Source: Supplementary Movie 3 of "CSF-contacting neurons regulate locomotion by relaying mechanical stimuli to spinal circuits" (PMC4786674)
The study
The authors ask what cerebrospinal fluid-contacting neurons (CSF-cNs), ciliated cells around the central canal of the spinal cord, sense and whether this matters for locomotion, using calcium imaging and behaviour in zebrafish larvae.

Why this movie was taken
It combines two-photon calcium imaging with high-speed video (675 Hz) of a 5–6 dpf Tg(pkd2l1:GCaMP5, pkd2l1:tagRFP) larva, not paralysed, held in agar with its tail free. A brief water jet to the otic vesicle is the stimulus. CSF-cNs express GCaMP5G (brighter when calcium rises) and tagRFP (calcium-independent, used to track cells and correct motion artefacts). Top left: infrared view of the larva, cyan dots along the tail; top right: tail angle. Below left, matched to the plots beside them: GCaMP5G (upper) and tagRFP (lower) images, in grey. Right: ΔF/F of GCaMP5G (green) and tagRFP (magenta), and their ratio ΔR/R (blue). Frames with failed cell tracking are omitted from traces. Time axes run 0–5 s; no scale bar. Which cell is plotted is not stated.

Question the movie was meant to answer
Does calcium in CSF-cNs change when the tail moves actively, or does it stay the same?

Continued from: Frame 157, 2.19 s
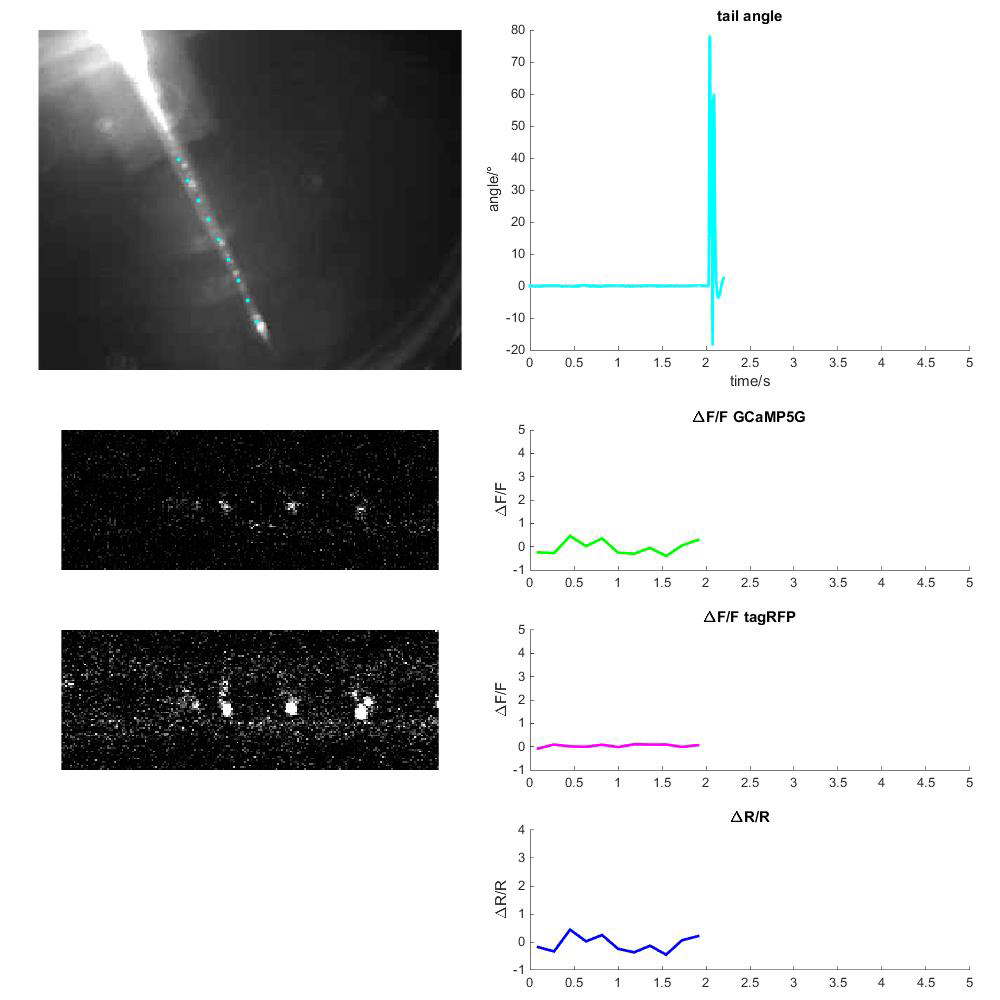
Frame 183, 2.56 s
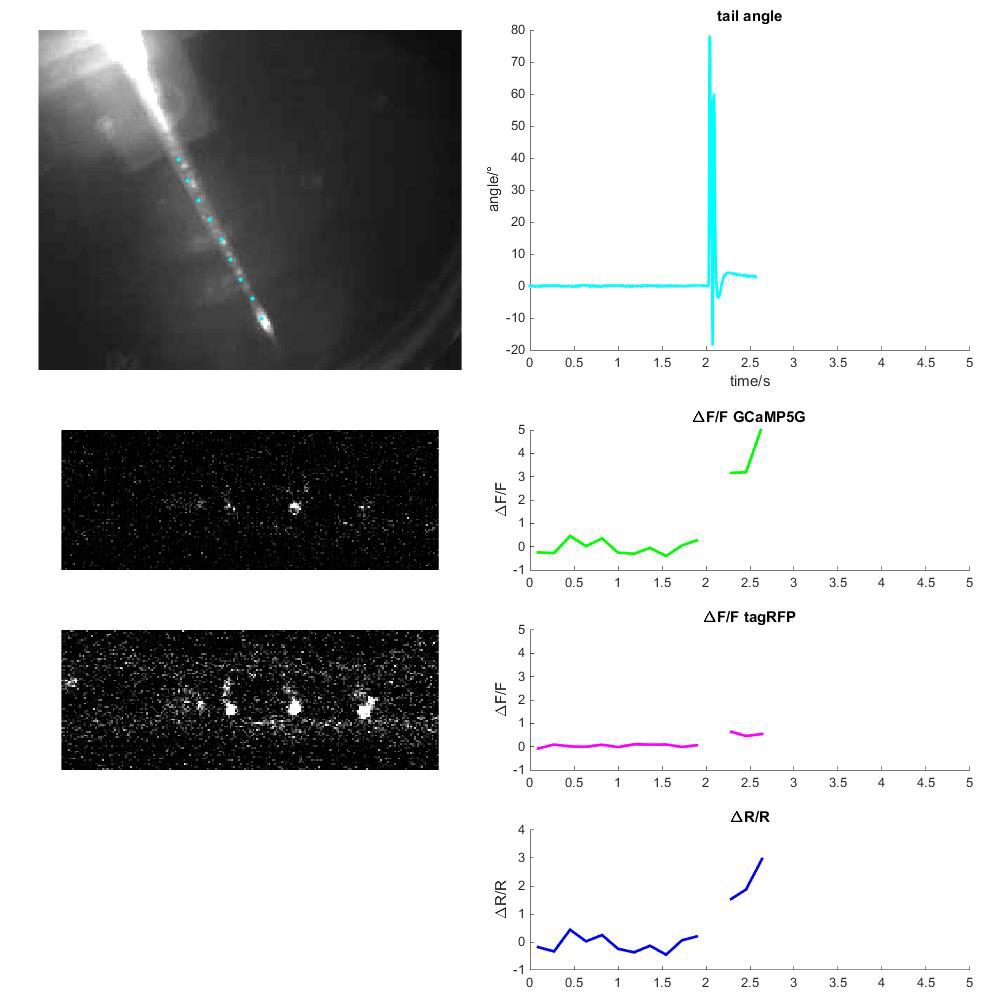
The plotted CSF-cN now has a clear calcium rise after the escape, and it keeps growing although swimming has stopped. GCaMP5G returns at about 3.2, holds there, then climbs to about 5, where the axis ends. tagRFP is also up, by about 0.5, so part of this comes from a shift in focus or position. The ratio, which largely corrects for that, still climbs from 1.5 to 1.9 to 3, far above the resting scatter of about ±0.45.

The middle cell brightens with the same timing and is very probably the one plotted. Its neighbours are up too, though less: the bright cell on one side and a fainter cell beyond it hold GCaMP5G at three to four times their resting signal, while the bright cell on the other side falls back to less than twice its own. A lone tagRFP cell farther along the cord shows no GCaMP5G rise, so the field is not simply brighter. The calcium rise is therefore shared by several cells, but only the middle one keeps climbing.

The tail rests at 3–4° with no further beats. Slow GCaMP5G kinetics may explain some of the delay, but a rise about 0.5 s after the bends suggests continued calcium entry in this cell, perhaps from lasting depolarisation or spiking. Residual bending, channel activity triggered by the bends and synaptic drive all remain possible.

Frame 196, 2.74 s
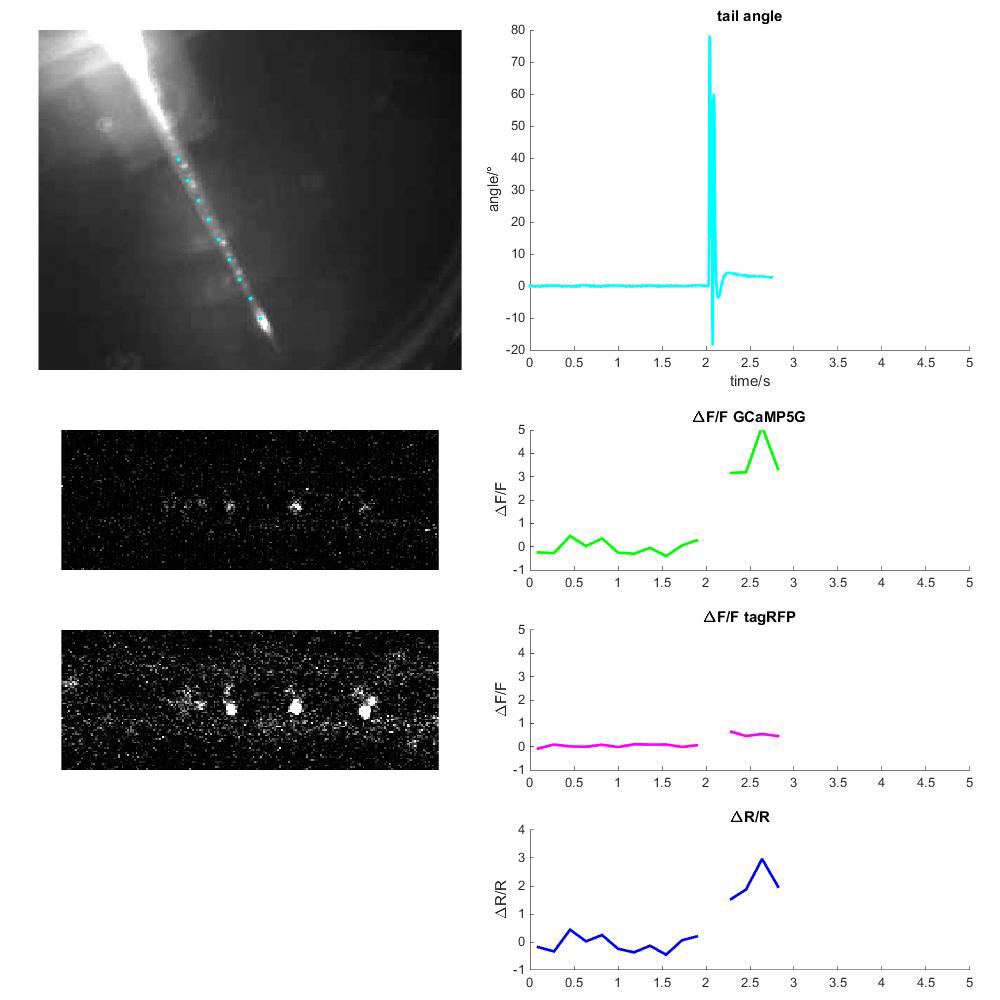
The plotted CSF-cN is still well above its resting calcium, but the signal has stopped rising. GCaMP5G drops from just over 5 to about 3.3 and the ratio from 3 to about 2, while tagRFP slips only from about 0.55 to 0.45, so a shift in position or focus explains little of the fall. The middle cell dims in step, which supports it being the one plotted.

A fall of this size in about 0.18 s fits GCaMP5G decay as calcium is cleared. Equally, the ratio is back near its value before the peak, and photon noise grows with brightness, so the peak may be one high sample on a plateau. That weakens my earlier inference of continued calcium entry long after the bends.

The tail holds near 3° without new beats, so the elevated calcium outlasts movement. It does so in more than one cell: the neighbour on one side still has about four times its resting GCaMP5G and the fainter cell beyond it about three times, while the neighbour on the other side has about twice. The response is thus shared along the row but uneven in strength.

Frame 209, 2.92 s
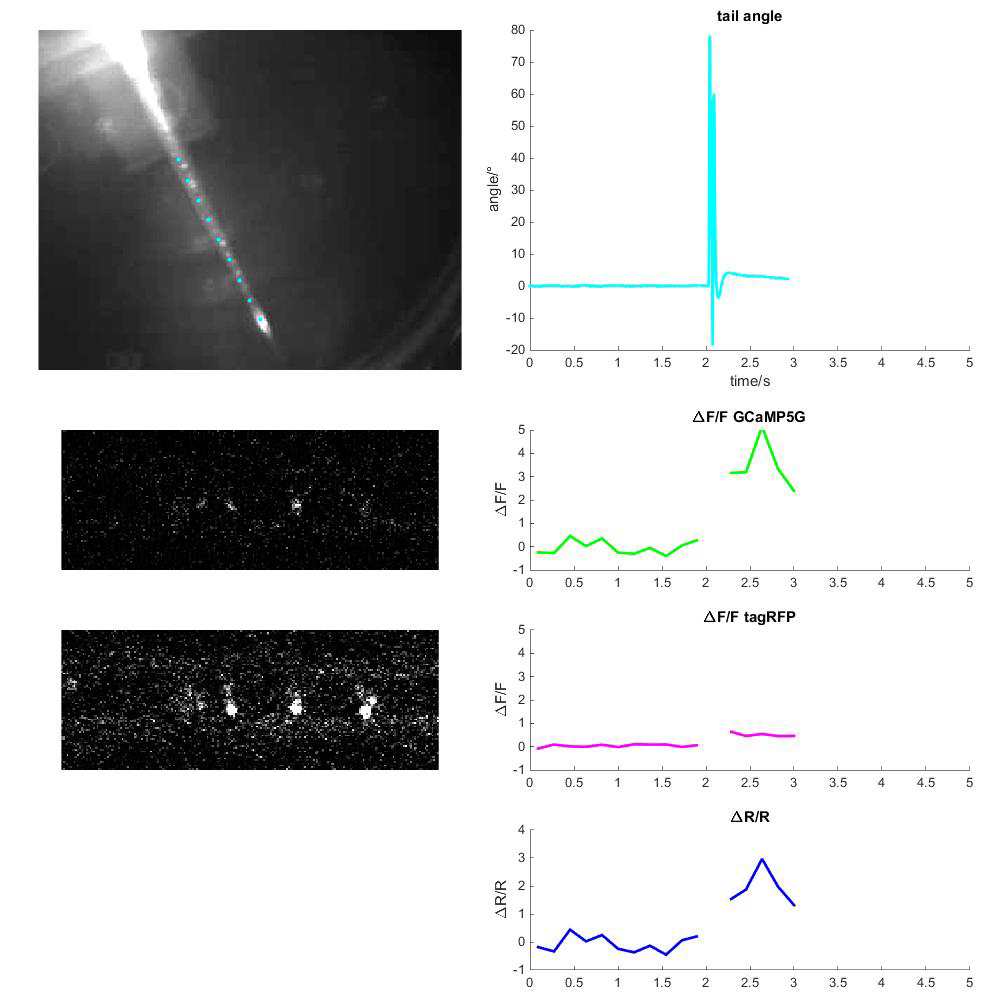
The plotted CSF-cN is now recovering, with calcium falling while the tail stays still. GCaMP5G drops again, from about 3.3 to 2.4, and the ratio from about 2 to 1.3, while tagRFP holds near 0.45, so the fall is not a further change of focus. The middle cell dims with it, again matching the trace.

Two successive falls make the ratio look like a single transient, shrinking by roughly a third per sample. That pace fits clearance of calcium by pumps and exchangers, blurred by slow GCaMP5G unbinding. It weakens the flat-plateau reading I raised last time, although three noisy samples cannot fix the true peak. The ratio is still well above its resting scatter of ±0.45.

The tail eases from about 3° to just over 2° without new beats. Since calcium rose after 2.3 s while this residual bend was already relaxing, the bend alone probably does not set the signal. Mechanical activation during the escape and synaptic drive remain unresolved.

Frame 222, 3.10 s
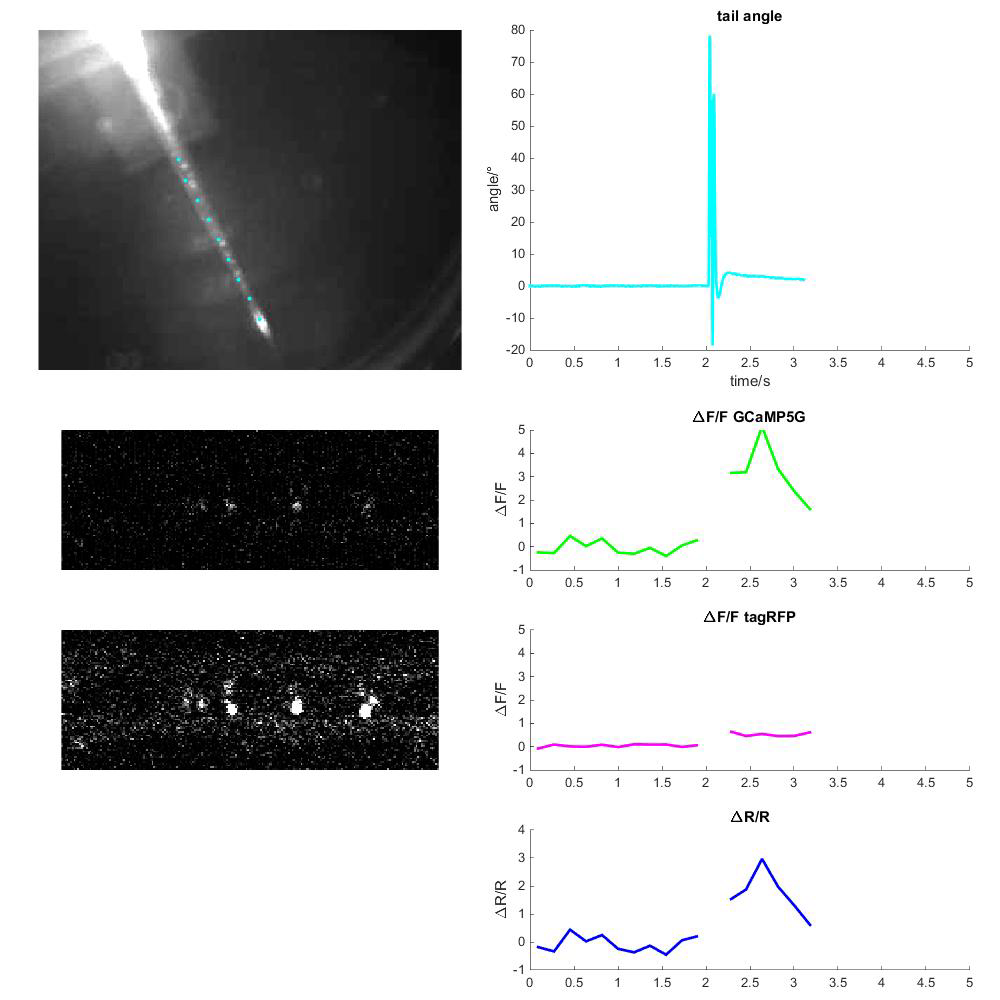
The plotted CSF-cN's calcium signal has fallen to about a fifth of its peak, about a second after the escape. GCaMP5G falls from about 2.4 to 1.6 and the ratio from 1.3 to about 0.6, only just above the resting scatter of ±0.45. The middle cell dims again, as expected if it is the one plotted.

The ratio halved from its peak in roughly 0.3 s, so extrusion now probably outweighs calcium entry. The last step is steeper than the one-third loss per sample I described, so the decay is not a clean exponential, or this sample is a low one. tagRFP creeps up to about 0.6, which contributes slightly to that drop. The row of cells, pushed along the cord by about two-thirds of a cell body just after the bends, has slid back to about a quarter of one, yet tagRFP has stayed high. A change of depth or focus therefore probably persists, and GCaMP5G alone would overstate the calcium that remains.

The tail eases to about 2° without new beats. The neighbour on one side still has about four times its resting GCaMP5G, nearly as much as before, so its calcium is falling more slowly than the plotted cell's. The recovery does not separate mechanical from synaptic activation.

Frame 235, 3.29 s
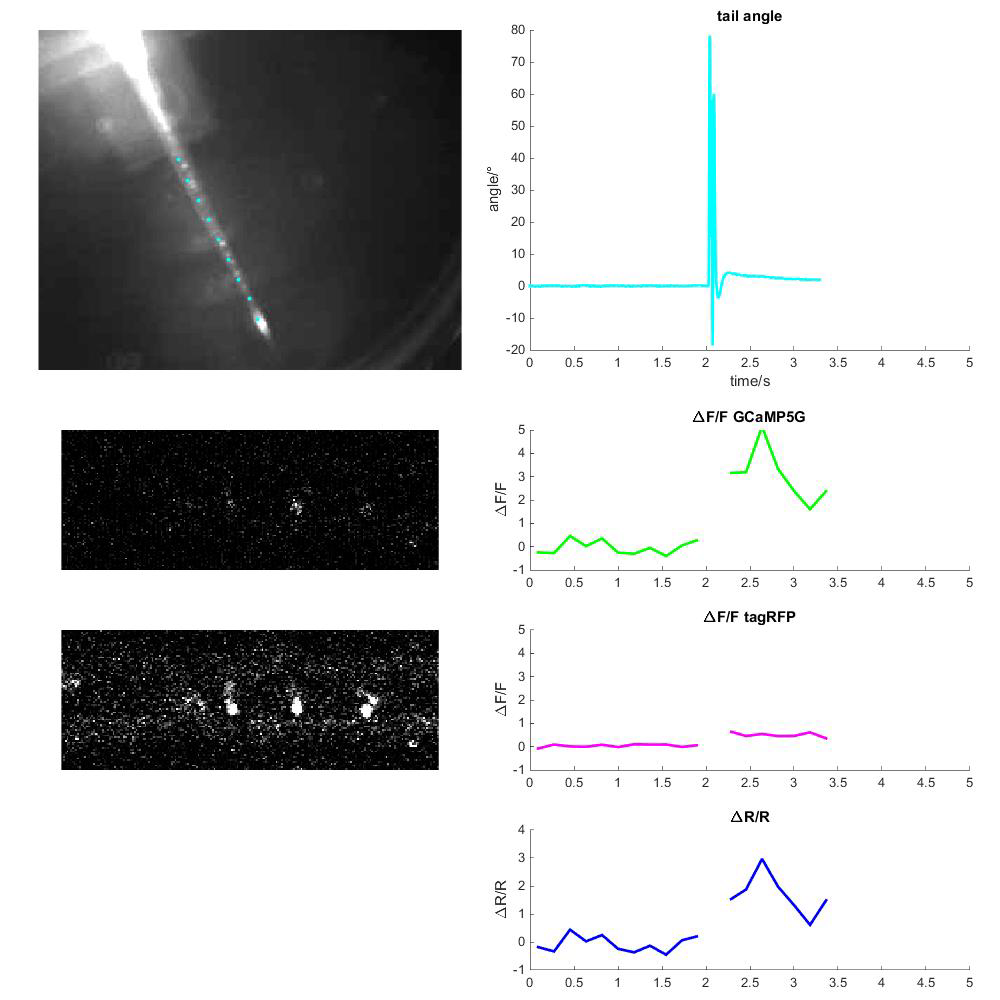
The plotted CSF-cN still carries raised calcium more than a second after the escape. GCaMP5G turns up from about 1.6 to 2.4 and the ratio from 0.6 to 1.5. tagRFP falls from about 0.6 to 0.35, so the cell is not simply coming into better focus, although that fall inflates the ratio step. The middle cell again shows the strongest GCaMP5G, while the neighbour on one side and the fainter cell beyond it drop sharply in this scan, which argues against a renewed rise shared across the row.

The ratio is now close to its value two samples ago, so the last low point was probably partly noise on a slower decay. A fresh burst of calcium entry, from spiking or Pkd2l1 channel opening, is possible, but one sample cannot show it. The tail stays near 2° without beats, so no new bend explains the upturn.

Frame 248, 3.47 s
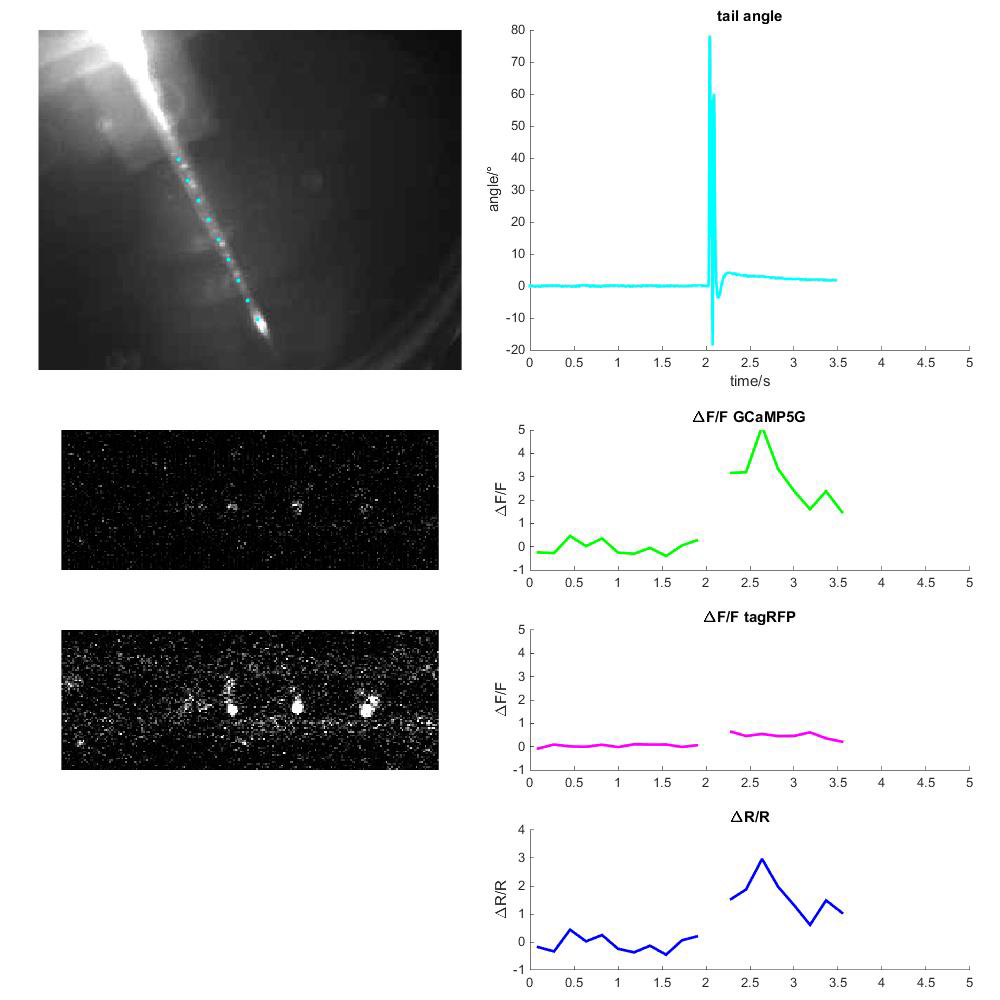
The plotted CSF-cN is slowly recovering again but still holds more calcium than at rest, about 1.4 s after the escape. GCaMP5G falls from about 2.4 to 1.5 and the ratio from 1.5 to 1.0, roughly a third of its peak yet about twice the highest resting value. The last three ratios, near 0.6, 1.5 and 1.0, scatter around 1, so the previous upturn looks more like noise than renewed calcium entry. This suggests slower clearance, over most of a second, than the rapid early fall I described.

tagRFP also drops, from about 0.35 to 0.2, so part of the GCaMP5G fall is not calcium. The cells have slid most of the way back along the cord since the bends, so the tissue is relaxing toward its pre-escape position. The middle cell dims but stays the clearest in GCaMP5G. The neighbour on one side is back at three to four times its resting signal, so its drop in the last scan was probably noise or focus and its calcium too remains raised. The tail eases just below 2° without beats, so this calcium still outlasts active movement.

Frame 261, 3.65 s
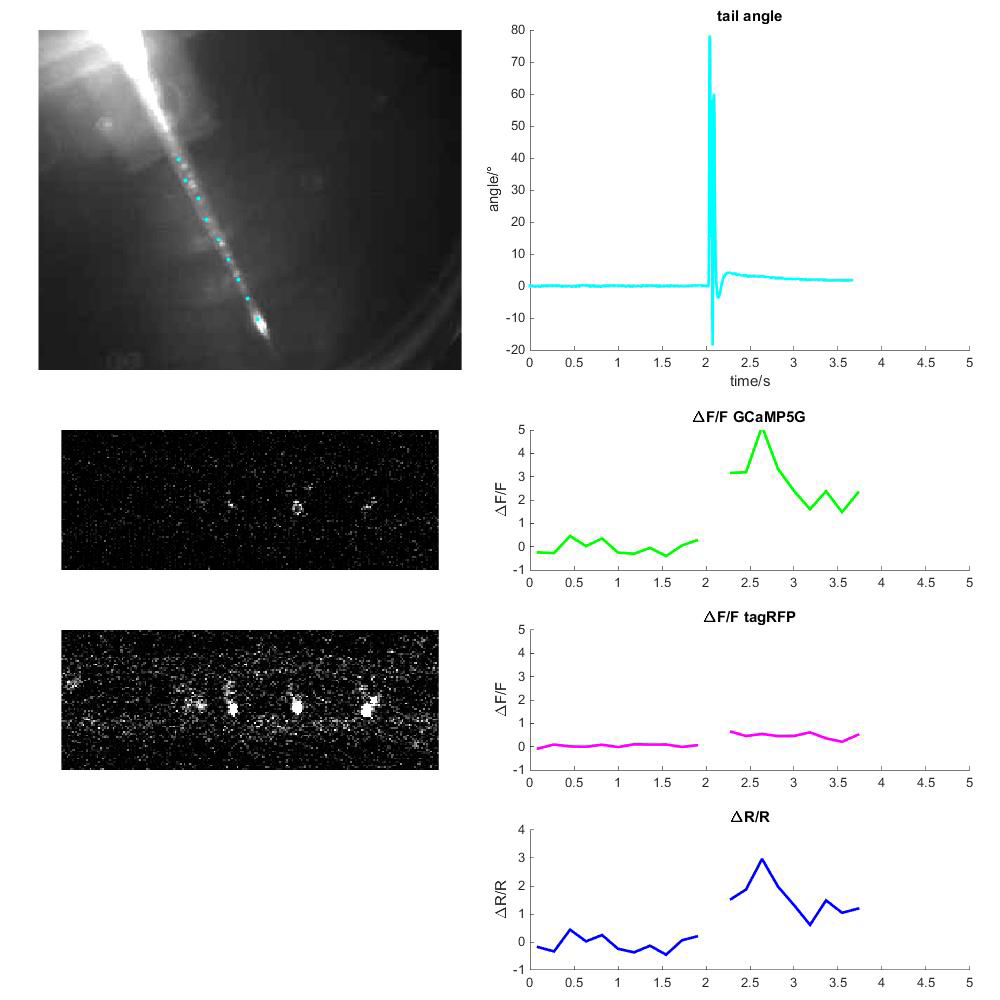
The plotted CSF-cN holds calcium above rest about 1.6 s after the escape, with no clear further clearance in this sample. GCaMP5G rises from about 1.5 to 2.3, but tagRFP rises with it, from 0.2 to 0.5, so the ratio moves only from about 1.0 to 1.2. Most of this upturn is therefore a change in focus or depth, not new calcium entry. The cells keep their places along the cord, near where they lay before the escape, so tagRFP is now varying without visible sliding of the tissue.

Since 3.0 s the ratio has scattered around 1 without a trend, so the fast early fall seems to give way to a slow tail or plateau. Slow calcium extrusion or continuing low-level spiking or channel opening could each sustain it; a small ratio offset from a changed imaging depth is also possible.

The middle cell now shows a faint ring of GCaMP5G, as expected if the indicator is mainly cytoplasmic. The bright neighbours on either side are weaker but still above their resting signal. The tail stays near 2° without beats.

